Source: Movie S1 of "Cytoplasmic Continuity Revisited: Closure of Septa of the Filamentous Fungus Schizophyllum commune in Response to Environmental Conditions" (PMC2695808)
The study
Hyphae of this basidiomycete are divided into compartments by cross-walls (septa) with a central pore. The authors disrupt single compartments of living, growing hyphae with a laser and watch the neighbouring compartment, to test the state of the septal pore under different growth conditions.

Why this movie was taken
It is one of six example movies showing how the state of a septum is judged after laser damage to the compartment next to it. Strain 4-8, grown in a glass-bottom dish in minimal medium at 25°C; which septum is tested and the exact medium for this movie are not stated. Transmitted-light view on a PALM laser microdissection system, with no fluorescent marker. The blue dot ringed in green marks the laser position; the yellow label "45" is not explained. Compartments were generally cut within 30 µm of the septum. The field of view differs between the first and last frames. Scale bar 30 µm; no clock is printed and the frame interval is not given.

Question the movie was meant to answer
After one compartment is damaged by the laser, does cytoplasm from the adjacent compartment move through the septum, and if so how much and for how long?

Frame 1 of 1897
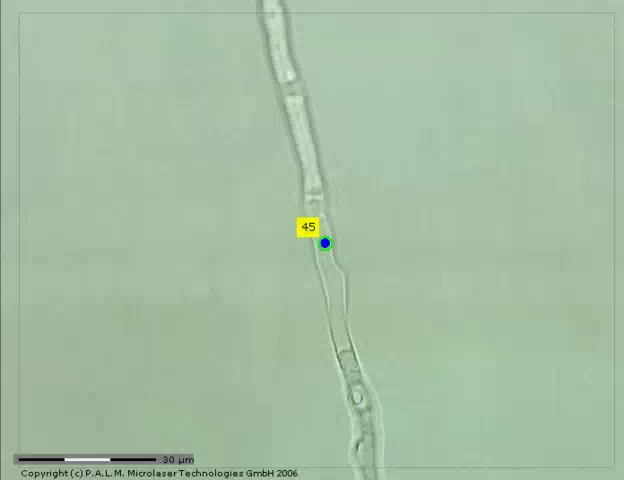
The system is a single Schizophyllum hypha, a walled tube under turgor that is divided into compartments by septa. In basidiomycetes like this one, the septum is typically a dolipore: a cross-wall with a narrow central pore, its rim swollen and flanked by membranous pore caps. An open pore lets cytoplasm and small organelles pass between compartments, while a plugged pore isolates them. Rupturing one compartment abolishes its turgor, so the intact neighbour should push cytoplasm through any open pore. The flow, or its absence, therefore reports the pore's state and how quickly it can be sealed.

The best candidate for the tested septum is the curved, dark boundary about 24 µm from the laser mark. It spans the hypha from wall to wall, lies within the usual cutting distance, and parts a clear stretch on the laser side from cytoplasm with granules and large rounded vacuoles. On the far side of the laser mark the hypha is refractile and interrupted twice, by a bright bar about 11 µm from the mark and by a similar gap about 23 µm further on. The two look alike, each lying between blunt ends of refractile columns, so they are probably cytoplasmic bridges between long vacuoles, though either could be a septum. The pore is too small to resolve, and no flow, and so no pore state, can be inferred yet.

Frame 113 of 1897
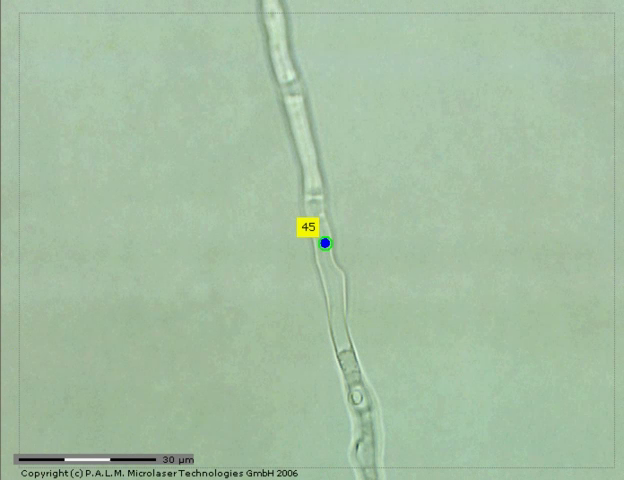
The hypha stays at rest over this interval. The curved boundary that is probably the septum keeps its place, and so do the granules and rounded vacuoles behind it. The clear stretch on its laser side gains no material, and the refractile columns and two interruptions on the other side of the laser mark also hold still. The walls neither narrow nor break at the mark, so there is no sign that turgor was lost.

This stillness fits a compartment that has not yet been cut, with pressure roughly balanced across the septum. In that state even an open pore need carry no net flow, so the pore could be open or plugged. The boundary bows toward the clear stretch, which might reflect slightly higher pressure behind it or simply the shape of the wall.

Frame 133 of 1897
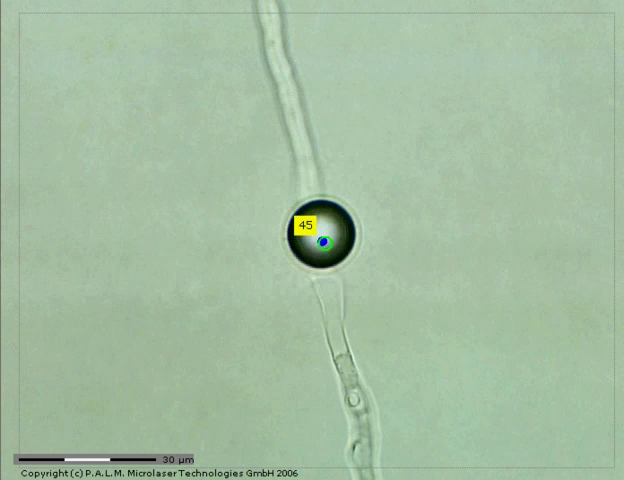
The laser has now breached the targeted compartment. Between frames 129 and 133 a sharply refracting sphere about 15 µm across, wider than the hypha, appears at the aiming point. It is probably a gas or vapour bubble made by local heating, not extruded cytoplasm.

The two sides of the wound respond differently. On one side, both interruptions, the near bar and the gap 23 µm further on, vanish together and the refractile segments merge into one continuous column reaching the bubble. A cross-wall could not dissolve this fast, and a septum torn beside the wound would not explain the loss of the distant gap, so both were probably cytoplasmic bridges between vacuoles. That column therefore probably belongs to the cut compartment and is surging toward its own breach, though defocus may add to the effect.

On the other side, the curved boundary survives and still spans the hypha. It and the vacuoles behind it shift together by less than 1 µm away from the wound, as the cut hypha recoils or the stage moves slightly, and they keep their spacing. A small bead, about 1 µm wide or less, is just visible on the boundary's wound face; it could be a trace of leaked material or debris. No surge crosses the boundary, so its pore is probably closed.

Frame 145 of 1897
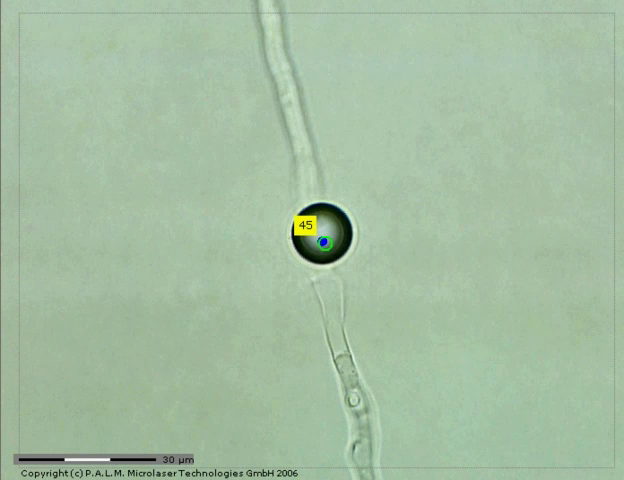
The cut compartment is probably emptying toward its breach on the side away from the curved septum. Faint granules appear in the bright column and lie progressively nearer the bubble, with one apparent shift of several micrometres within two frames. This directional drift, unlike the column's earlier change in appearance, is hard to explain by defocus alone. Loss of pressure at the wound would drive such flow much faster than ordinary organelle transport. No cross-wall is visible between these granules and the bubble, so their movement says nothing about a septal pore.

The compartment behind the curved septum gives no matching response: the boundary, the granules and the rounded vacuoles stay in place, and the stretch between boundary and wound remains clear apart from the tiny bead on the boundary's face. The bubble has shrunk from about 15 to 13 µm, which fits gas dissolving into the medium better than pure vapour, which would collapse almost at once.

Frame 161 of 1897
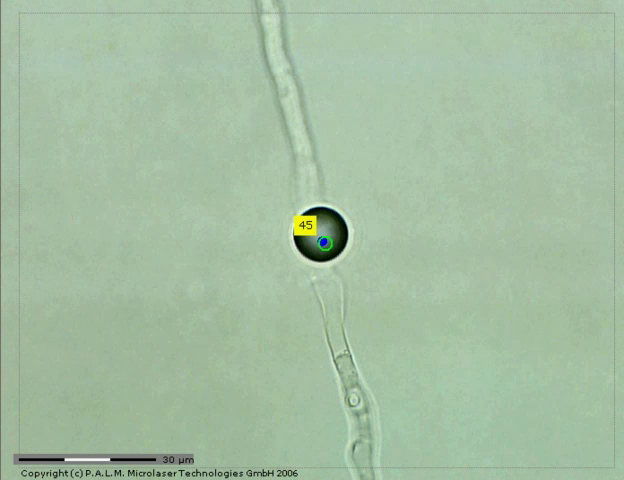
The cut compartment keeps draining toward its breach. One small dark granule or organelle cluster in the column can be followed for about 12 µm toward the bubble over 11-12 frames, at a fairly steady pace of roughly 1 µm per frame, while a neighbouring dark body at the column's edge hardly moves. Contents are therefore probably sliding past structures that lie against the wall. The granule is apparently carried by bulk flow to the open wound, although without a frame interval motor-driven transport cannot be excluded on speed alone.

The granule's last clear position coincides with a faint transverse line where the column changes appearance, and it is not traceable afterwards, so the end of this track does not show that flow has stopped. The bubble, now about 12 µm wide, hides whatever escapes.

Behind the curved septum the granules and vacuoles stay put, and the clear stretch in front of it receives no stream of granules. The bead on its wound face is still only about 1 µm wide.

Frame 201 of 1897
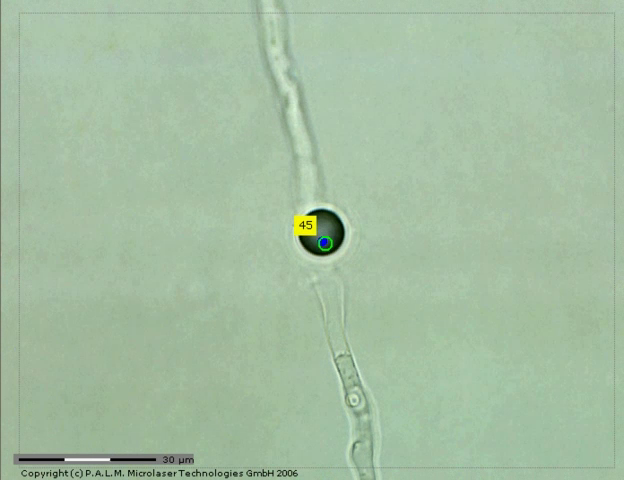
The cut compartment is still rearranging. Its refractile column gradually becomes more sinuous and indented along the side, most clearly by the end of the interval. This could be a long vacuole reshaped as peripheral cytoplasm slides past it toward the wound, although a local focus change could exaggerate the effect. The hyphal outline does not visibly narrow, so the wall keeps its shape as contents move. No granule can be followed over a long path as before, so the flow may have slowed or may simply lack a visible tracer.

The faint transverse line where the earlier granule was lost stays about 18 µm from the laser mark; it may be a vacuole boundary or a change of focus along the hypha. The bubble has shrunk to about 10 µm. Behind the curved septum the vacuoles and granules remain in place, so more than 60 frames after the cut there is still no sign of leakage through its pore beyond the tiny bead on its wound face.

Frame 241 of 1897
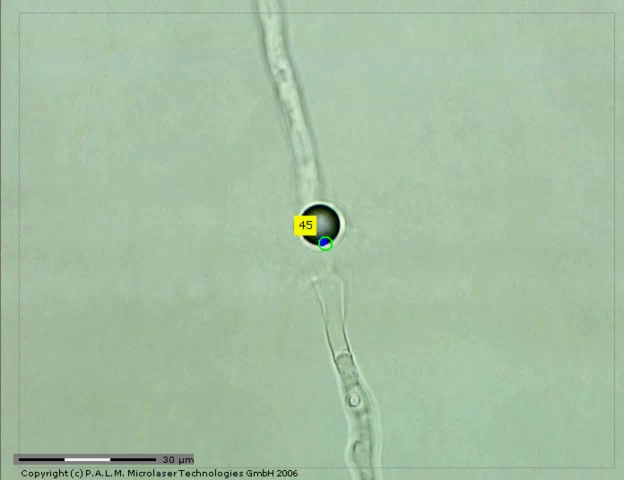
The cut compartment is still moving its contents toward the breach. Its indented refractile column first smooths out, then fresh dark granules and elongated inclusions, perhaps organelles and small vacuoles, enter the visible stretch from farther away and travel wound-ward at roughly 0.4-0.7 µm per frame. That is somewhat slower than the single granule followed earlier, as expected if pressure is falling, but still a sustained stream. The transverse line fades during the interval, making a shifting vacuole boundary or a focus effect the likelier explanation for it.

The shrinking bubble, now about 9 µm, exposes a gap where the hyphal walls end in frayed edges, so the laser has cut through the hypha rather than merely pierced it. No plume fills that gap from the septum side. The curved septum and the vacuoles behind it keep their positions, and the stump between septum and wound stays clear. The emptying is thus one-sided, as it should be if the septum is closed and the other side opens directly onto the wound.

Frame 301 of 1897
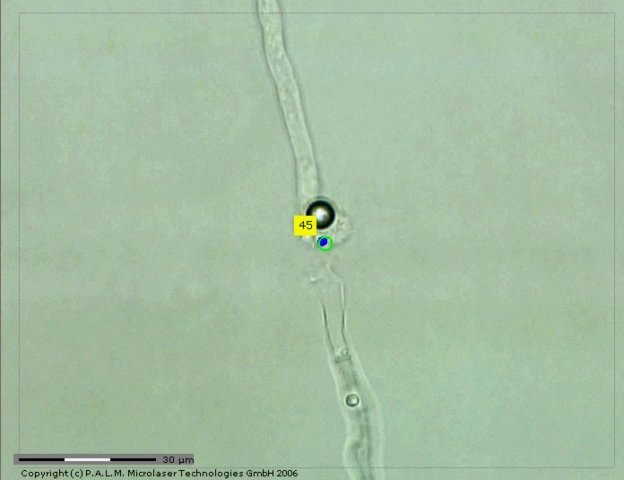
The cut compartment now empties steadily, and its contents collect outside the hypha. A dark inclusion travels more than 20 µm toward the wound at about 0.5-0.6 µm per frame on average, and others follow it at similar speed. As they near the wound, a lobed, granular mass appears beside the bubble. It spreads past the bubble's former edge, so it is newly arrived and not merely uncovered. It is probably cytoplasm escaping through the open end of the tube. Because no cross-wall lies along the visible part of this path, the outflow shows drainage of the damaged compartment and is not evidence of an open septum.

A long, clear, vacuole-like column now fills much of this side, probably drawn forward as cytoplasm leaves. Its walls show no obvious collapse.

The curved septum still holds: the vacuole behind it keeps its place, its sharper rim being an effect of focus. The bead on the wound face now reads as a ring nearly 2 µm wide. It may have grown by slight leakage through the pore, or better focus may simply show it whole; either way the amount is minute.

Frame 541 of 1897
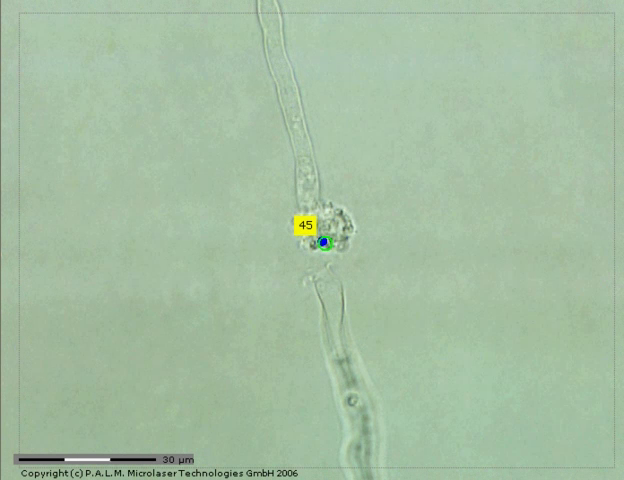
The clump outside the wound stops growing well before flow inside the cut compartment does. Its outline expands until about frames 341-361 and then holds at about 10 µm. A smooth, round body about 4 µm across, probably a vacuole or membrane-bound droplet, swells from it by frame 333 and is lost by 377, about when the bubble disappears. Yet batches of granules keep running toward the wound at roughly 0.5-0.6 µm per frame until about frame 500, then slow to about 0.3. Clear vacuolar or soluble contents are therefore probably escaping without adding to the clump, or particles are packing inside it.

From about frame 461 the long clear column gives way to granules and small rounded vacuoles, which crowd the cut end of the tube by frames 501 to 541. They seem to be held back there by the extruded clump, which is probably closing the breach. Since they gather at the wound itself, this is not plugging of a septal pore.

Across the wound, the septum and the vacuole behind it stay exactly where they were.

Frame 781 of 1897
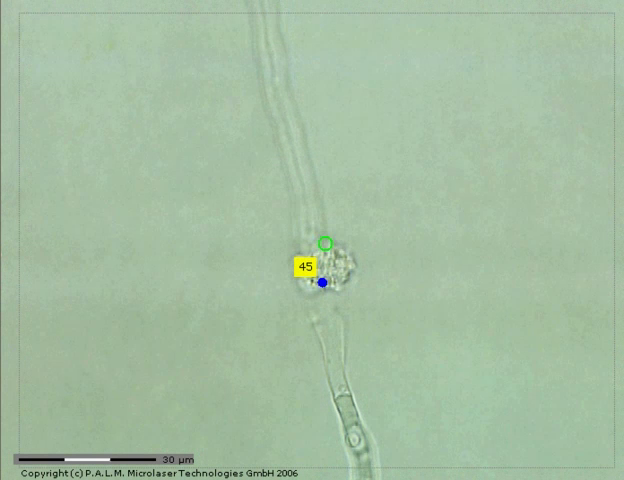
The cut compartment finishes draining early in this interval. The last refractile granule cluster moves about 10 µm further toward the wound, slowing from about 0.3 to 0.1 µm per frame, and comes to rest against the packed material at the cut end by about frame 605. A smooth slowing like this fits a driving pressure that runs down, a breach that clogs, or both. The clump neither grows nor sheds material, and the tube behind the last granules is left pale.

Refocusing around frames 605-621 then brings the other side of the wound into sharp view. The septum is a thin, slightly domed crossbar about 24 µm from the laser mark. The stump on its wound side is empty and open-ended, whereas the compartment behind it still holds granular cytoplasm and a large rounded vacuole that has kept its position since just after the cut. This sharp contrast, hundreds of frames after the neighbour lost its pressure, is what a closed pore should produce.

A round bead about 2 µm wide sits on the septum's emptied face. If it is leaked cytoplasm it amounts to only about 4 µm³; debris or a membrane vesicle is equally possible. The displacement at frame 781 is a stage move.

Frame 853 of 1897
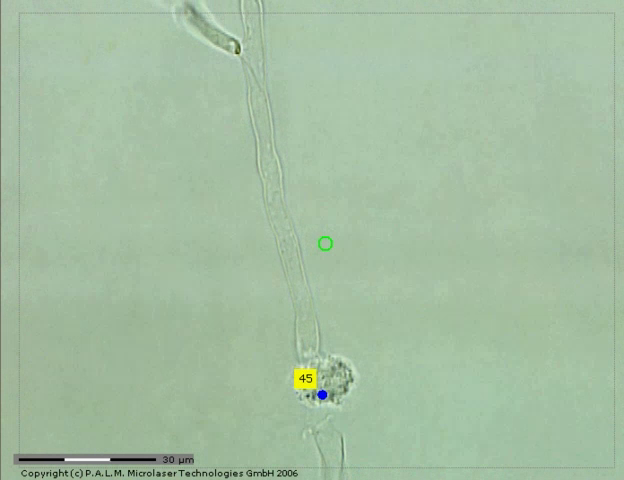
The wounded hypha stays quiescent: the extruded clump keeps its size and outline as the operator moves the stage and refocuses along the side that drained, so there is no renewed bulk outflow.

In focus, that side is a pale tube about 5 µm wide with thin, slightly wavy walls and sparse small granules, as expected of a compartment that has lost much of its cytoplasm and turgor. No clear crossbar interrupts it for roughly 70 µm from the clump, which supports the view that this whole stretch is the cut compartment, emptied through its own breach.

At the far end, what looks like a side branch meets the hypha. Its dense contents stop at a dark, sharp boundary, probably a septum at the branch base that held back the branch's cytoplasm, though an overlapping hypha is possible. Whether that pore ever leaked cannot be told, since the earlier views did not include it. A thin oblique line crosses the main tube on the wound side of the branch and could be another septum or a fold in the slack wall.

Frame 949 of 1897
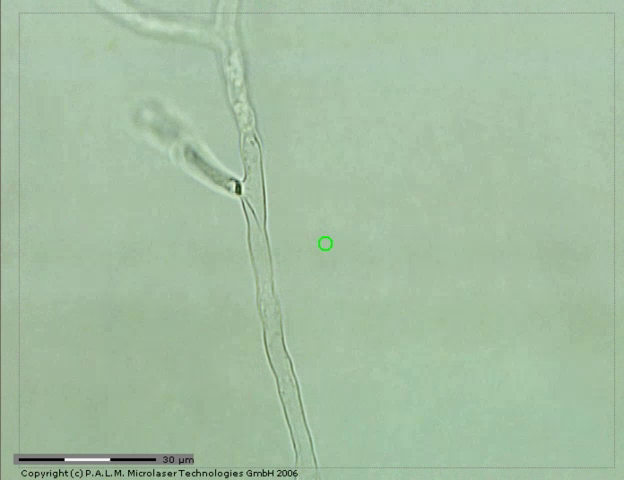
Cytoplasm beyond the branch is still creeping toward the drained tube, while the tube itself is still. From about frame 889, when this stretch can be followed, granules and small rounded bodies, probably vacuoles, advance toward the branch at about 0.08 µm per frame, several times slower than during the main outflow. Sparse granules in the pale tube on the wound side of the branch keep their places. The creeping cytoplasm is therefore not simply streaming on down to the wound.

The pale tube runs about 75 µm from the clump to the branch. A sharp oblique line crosses it from the wound side of the branch base to the opposite wall. This could be a septum, or a fold where the slack wall is pinned by the branch. Roughly 10 µm past the branch, the main hypha narrows at a shoulder, beyond which it is packed with granules. The dark-ended branch keeps its dense contents, as a closed pore would allow, although equalised pressure would do the same.

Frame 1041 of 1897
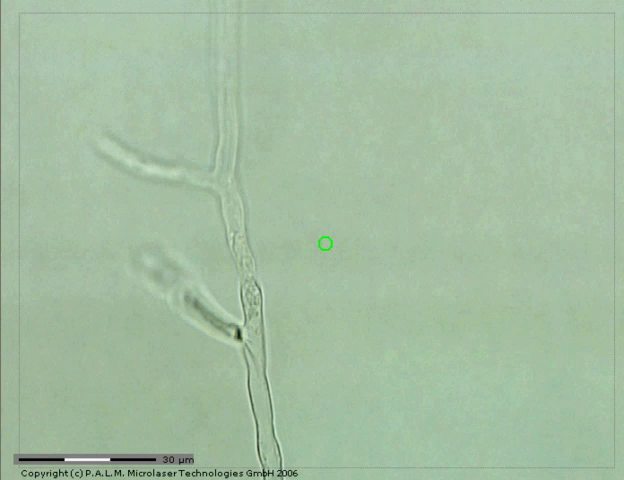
The granular cytoplasm beyond the branch keeps creeping toward the drained tube. Measured against the dark-ended branch, which moves only with the stage, the main front starts about 9-10 µm short of the branch base, passes the shoulder easily and covers about 5 µm, so that a few sparse leading granules already lie beside the base. That is about 0.055 µm per frame, roughly ten times slower than the granules during the main outflow. The shoulder is therefore just a change in hyphal width. The tube toward the next fork also looks paler, suggesting the whole column is shifting, although focus is poorer there.

The few granules in the drained tube on the wound side of the oblique line still hold their places. Something at or near that line probably keeps the two stretches apart, a septum or a pinched fold, unless the remaining granules are merely stuck to the wall while clear fluid passes them. Weak residual pressure could drive the creep; active transport or vacuole expansion is also possible. The dark-ended branch keeps its contents.

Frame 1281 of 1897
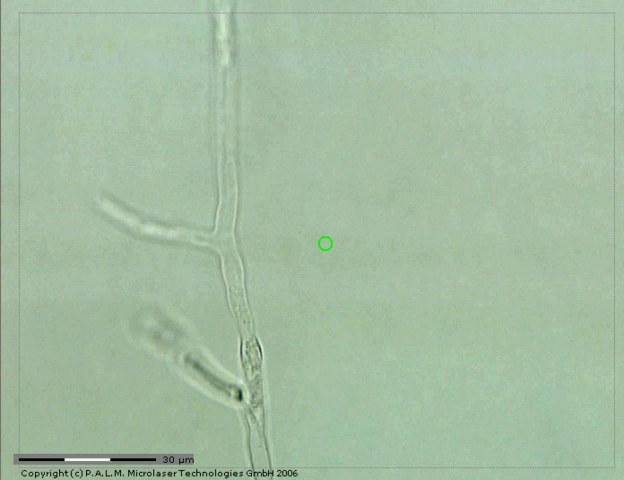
The creeping cytoplasm now piles up beside the branch and nearly stops. Granules and small vacuoles advance at about 0.05 µm per frame until around frame 1160, then slow to about 0.01. They pack the stretch beside the dark-ended branch and reach about 3-4 µm past its base, meeting the oblique line. Material arriving behind them comes to rest in turn. Beyond the line the drained tube stays pale, with no visible plume entering it. Meanwhile the hypha between the shoulder and the next fork grows paler and sparser, and farther back the end of a bright, probably vacuolar, body creeps 3-4 µm toward the wound. The column is therefore being drawn forward and compacted.

Accumulation against a fixed line, with nothing granular seen to pass, makes it likelier that the line is a septum whose pore is plugged or too narrow for organelles. A fold pinching the slack tube remains possible, since the line runs very obliquely for about 7 µm. Soluble cytoplasm could still seep through unseen, which would help explain the slow creep; active transport or vacuole expansion could also cause it. The dark-ended branch still keeps its contents.

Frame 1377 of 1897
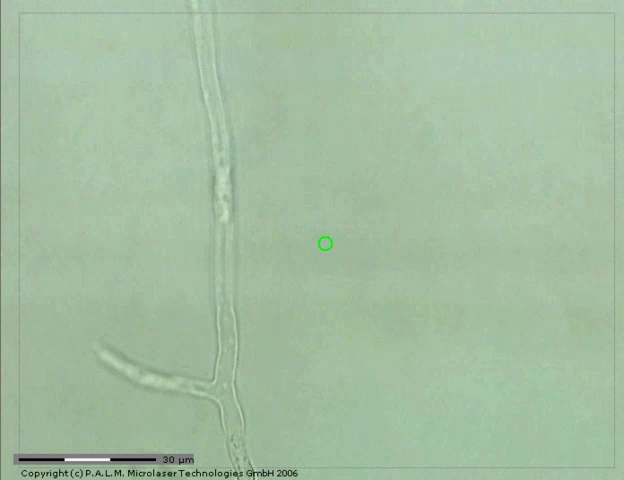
The side of the hypha beyond the oblique line has nearly stopped advancing. The leading end of the bright, probably vacuolar, body farther back gains at most about 1 µm on the fork in 96 frames, close to measurement error. Granules just behind the shoulder also keep roughly their place, and the packed column beside the dark-ended branch shows no new plume before the stage move carries it out of view. This fits a flow that has run down as a pore sealed or pressures equalised, but seepage at the oblique line can no longer be checked.

The newly exposed hypha shows that the bright body is only about 12 µm long, with pale, sparsely granular tube on both sides and smooth, parallel walls. The compartment is therefore probably still inflated, with much of this stretch occupied by clear vacuole or thin cytoplasm; defocus may hide small organelles. The fork's branch keeps its refractile contents. No crossbar is visible here.

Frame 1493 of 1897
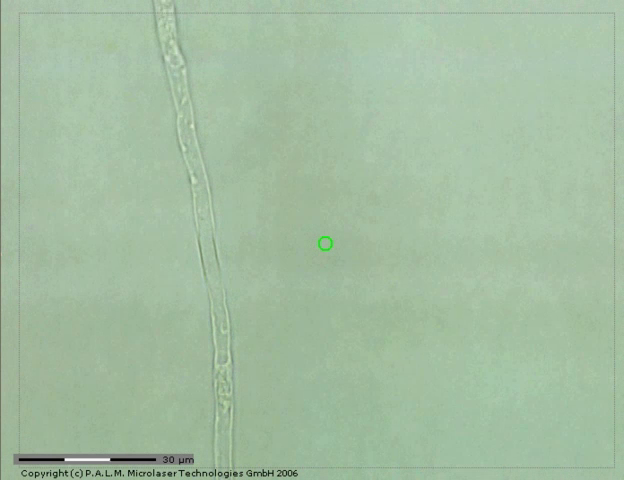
The living side of the hypha shows no further measurable bulk flow. While the operator follows it away from the wound, the compact body behind the fork stays level with the fork until that leaves view, then keeps its spacing from granules farther back. This fits pressures having largely equalised after leakage or sealing, though slow seepage or short organelle movements could be missed.

Better focus corrects my reading of that body as a bright vacuole: it is a packed plug of granules and small vacuoles about 10 µm long. A curved boundary on its rear side, bowed toward the wound, is probably the rounded end of a long clear vacuole, making the plug a cytoplasmic bridge between vacuoles; a septum there is less likely but possible. Some 35-40 µm farther back the hypha again holds granular, vacuolated cytoplasm within smooth walls, so this distant region has not drained wholesale. No definite crossbar appears along roughly 120 µm behind the fork.

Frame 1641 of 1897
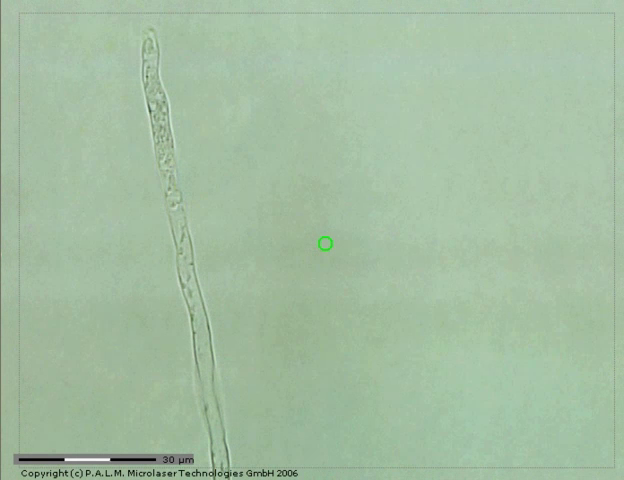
This side of the hypha leads to its tip: the operator's tracking reaches a rounded, closed, slightly tapered end, about 180 µm from the branch, with no clear crossbar on the way. The drained tube therefore lay on the tipward side of the wound, its contents ran rearward, away from the apex, and the curved septum that kept its contents lies on the older side. If the oblique line by the branch is only a fold, the laser cut the apical compartment and the curved septum is the first behind the tip. If the line is a septum, the laser cut the second compartment. In either case the curved septum bounds the cut compartment.

Dense granular cytoplasm still fills roughly the last 30 µm, and contents become sparser and more vacuolated behind it, as is usual in tip-growing hyphae. The apical pool that supplies growth has therefore not been lost. A ring-like vacuole 35-40 µm behind the tip keeps its spacing from granules nearer the wound, so bulk flow is no longer detectable. The tip appears only at the end of the interval, so whether it is extending cannot be told.

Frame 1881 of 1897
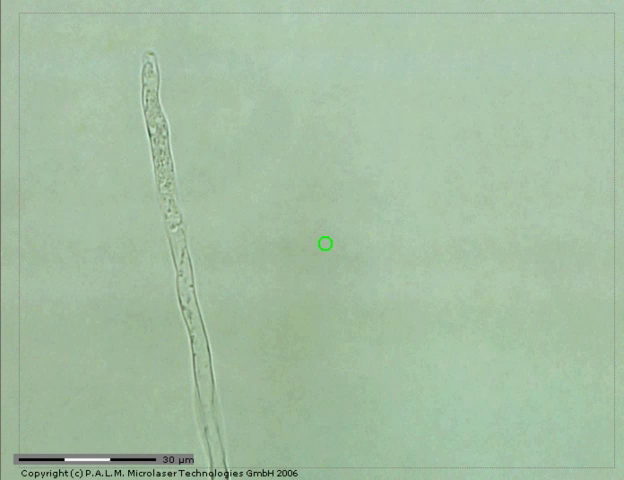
The apical end of the hypha is quiescent, and its contents are no longer measurably drawn toward the wound. The ring-like vacuole stays about 37 µm behind the tip, the granules on its wound side keep their places, and the dense apical cytoplasm neither thins nor retreats. Changes in the sharpness of the rounded inclusions follow focus. With the tip as a fixed landmark, this strengthens the case that bulk outflow has ended, either because a barrier toward the wound has sealed or because pressures have equalised.

The smooth, uncollapsed walls fit retained turgor but do not prove it, since a stiff wall can hold its shape. The tip neither bulges nor advances by more than about 0.5 µm over the last 200 frames. Growth may have paused after pressure loss or, with the frame interval unknown, the interval may be too short to show extension. In another fungus, Aspergillus niger, 58% of wild-type hyphae went on growing after their second compartment was cut [PMC5519613], so a pause would not be inevitable.

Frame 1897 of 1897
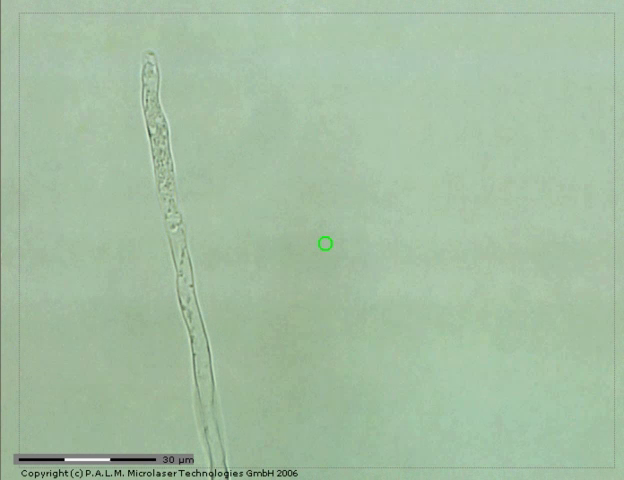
The apical end does not visibly change over these last 16 frames. The ring-like vacuole, the granules on its wound side and the dense cytoplasm behind the tip all keep their spacing, and the tip neither extends nor retracts. So short an interval adds little beyond confirming that no fast bulk flow remains.

Taken together, the movie best fits a closed septum on the older side of the wound. The cut compartment emptied through its breach from the tipward side, while across the wound the cytoplasm behind the curved septum stayed in place, with at most a 2 µm bead on the septum's face as a trace of leakage. On the tipward side, cytoplasm beyond the branch crept toward an oblique line, packed there and slowed to rest. If that line is a second septum, it let material through earlier and then closed or clogged; if it is a fold, the whole stretch to the tip belongs to the cut compartment. Without a frame interval, none of this can be given in seconds.

